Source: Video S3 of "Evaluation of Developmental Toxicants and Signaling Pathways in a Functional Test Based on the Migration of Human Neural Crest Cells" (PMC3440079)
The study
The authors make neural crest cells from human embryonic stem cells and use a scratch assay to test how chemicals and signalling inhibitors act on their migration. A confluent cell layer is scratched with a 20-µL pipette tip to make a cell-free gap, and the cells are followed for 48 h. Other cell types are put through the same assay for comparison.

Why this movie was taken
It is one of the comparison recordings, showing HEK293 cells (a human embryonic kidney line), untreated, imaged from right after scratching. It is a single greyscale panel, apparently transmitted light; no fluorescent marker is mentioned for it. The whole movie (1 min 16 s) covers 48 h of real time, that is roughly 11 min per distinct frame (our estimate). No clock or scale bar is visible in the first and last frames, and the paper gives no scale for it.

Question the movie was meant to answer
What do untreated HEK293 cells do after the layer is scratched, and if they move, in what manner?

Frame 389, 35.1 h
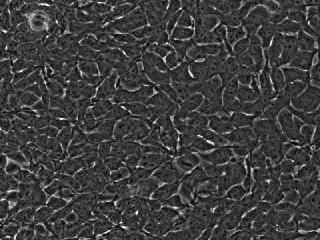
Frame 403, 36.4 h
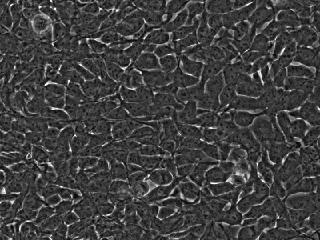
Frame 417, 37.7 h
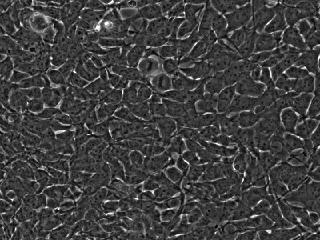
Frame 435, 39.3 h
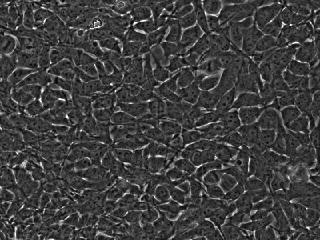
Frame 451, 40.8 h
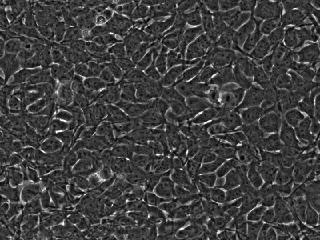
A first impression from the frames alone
Smooth, sharply bordered patches open beside dividing cells in the crowded, arrested layer and refill within about an hour. Seen: featureless patches about as large as a cell appear at about 35.2-35.8, 38.1-39.3 and 40.9-41.6 h, with a smaller one at 40.0-40.2 h. Each lies against a rounded or just-divided cell, at a different site each time. Textured neighbours then bulge in and cover it. Their interior resembles the earlier bare dish. None is recorded during the fast flow, when stretching should open holes most easily. Inference: mitotic rounding or cytokinesis breaks contacts once the layer has little slack, or crowded junctions trap fluid and lift a blister. A very thin, flat cell or a giant bleb is also possible. The background doesn't predict transient holes in a layer that has stopped migrating.

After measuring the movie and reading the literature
Clear patches briefly open beside dividing kidney cells
In one movie of a crowded human kidney cell layer, three clear patches up to about the size of a cell opened beside cells that were dividing or about to divide, and were covered again in about 0.6 to 1.4 hours; whether they are bare gaps or fluid pockets was not tested.

What was not tested comes first: no tracer, membrane label or depth information shows whether the patches are holes, no census or chance test links them to division, and no mitotic block shows cause. The case is three patches in one field of one movie.

After the HEK293 sheet has crossed the field, net drift falls to about zero while cells keep moving locally at roughly 5 um/h. Three smooth, sharply edged patches, up to about 190, 117 and 123 um2, then open and close. They are not frame repeats or stage jumps. A scan of frames 215-532 that ignored location, with a cut chosen after seeing them, returned just these three as linked tracks. Two of the three reach the smoothness of bare dish; the second does not, and single patch frames overlap thin flat cells elsewhere.

All three lie beside a dividing or pre-division cell. In two, a rounded cell flanked by smooth pockets reaches anaphase and a clear patch is there one frame later, about five minutes. In the other, a small lens appears beside an anaphase cell and grows as a second neighbour withdraws its flank and enters metaphase. The reader's fourth, smaller patch is probably the forerunner of the third. Textured lobes cover each patch in 0.6 to 1.4 h.

The count also speaks against a general rule: at least seven other divisions viewed, about four of them in the settled layer, left no large patch. I therefore claim only that some divisions in this layer are accompanied by such a patch. The preferred reading, about 65%, is that a rounding cell vacates part of its footprint and neighbours are slow to follow. The rim has the same shape as the free front, though not the same brightness. A fluid pocket under a continuous membrane is the main rival, at about 20%, because phase contrast cannot tell it from bare dish and early outlines are lens-shaped. The proposed role of crowding is not shown.

The source text passages and Figs 3 and 4 do not report the patches; the other two movies contain no confluent layer in the frames viewed. The nearest opened paper found tracer leakage at approximately all mitotic endothelial cells. Healing holes in MDCK layers are known by a division-independent route, and stronger mitotic cell-cell adhesion argues that gaps should be uncommon. What remains new is the time course of three cell-sized patches in HEK293: a modest new case of a known kind, within the open papers searched.

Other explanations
Fluid pocket or blister under a continuous membrane, about 20%. For: convex lens-like outlines at 390-392 and 443-447; clear fluid looks like bare dish in phase contrast; small smooth pockets occur elsewhere. Against: closure by advancing lobes and a front-like rim. Not excluded.

Giant organelle-free bleb or very thin flat cell, about 10%. For: blebs accompany division; thin cells score 0.15-0.20, overlapping single patch frames. Against: all three patch minima are lower (0.073-0.135), patches are indented by several neighbours and last up to 1.4 h.

Tear unrelated to division, with the neighbouring mitoses coincidental, about 4%. Against: 3 of 3 adjacency and one-frame timing in two; but no chance test was made.

Artefact of processing, focus or splicing, about 1%. Against: coherent evolution over 7-16 distinct frames with negligible shift.

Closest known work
Nearest, PMC9332325 (opened): in cultured endothelium approximately 100% of mitotic cells were associated with tracer spots, and the paper cites leaky junctions at dividing cells in vivo. Same: the layer becomes locally leaky at mitosis. Differs: endothelium, tracer accumulation rather than a visible patch, no opening and closing times. What is left as new: three cell-sized patches followed through opening and closing in an HEK293 layer, without proof that they are holes.

PMC4696517 (opened): MDCK cells rounding against micropillars make space or escape, and daughters return. Differs: engineered confinement, no layer gaps as the result in the passages read.

PMC10104879 (opened): mitotic cells weaken matrix adhesion but strengthen adhesion to neighbours; the second half argues against routine gap opening.

PMC13469578 (opened): model of spontaneous, sometimes healing MDCK holes on soft substrates; holes also form with mitomycin, so division is not necessary there.

PMC8034978 (opened): cytokinetic bridges torn open in zebrafish rab25 mutants; no bare substrate.

PMC7132200 (abstract only): E-cadherin falls during mitotic rounding in Drosophila.

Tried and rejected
An absolute smoothness cut gave 1,387 late hits and was dropped for a frame-normalised 5-px disc. Block phase-correlation gave implausibly low speeds and was replaced by optical flow with a synthetic-shift control. Interior grey level was rejected as proof of bare dish. Core areas undercount indented stages. No division census or chance test was achieved. Dependence on crowding was not established.

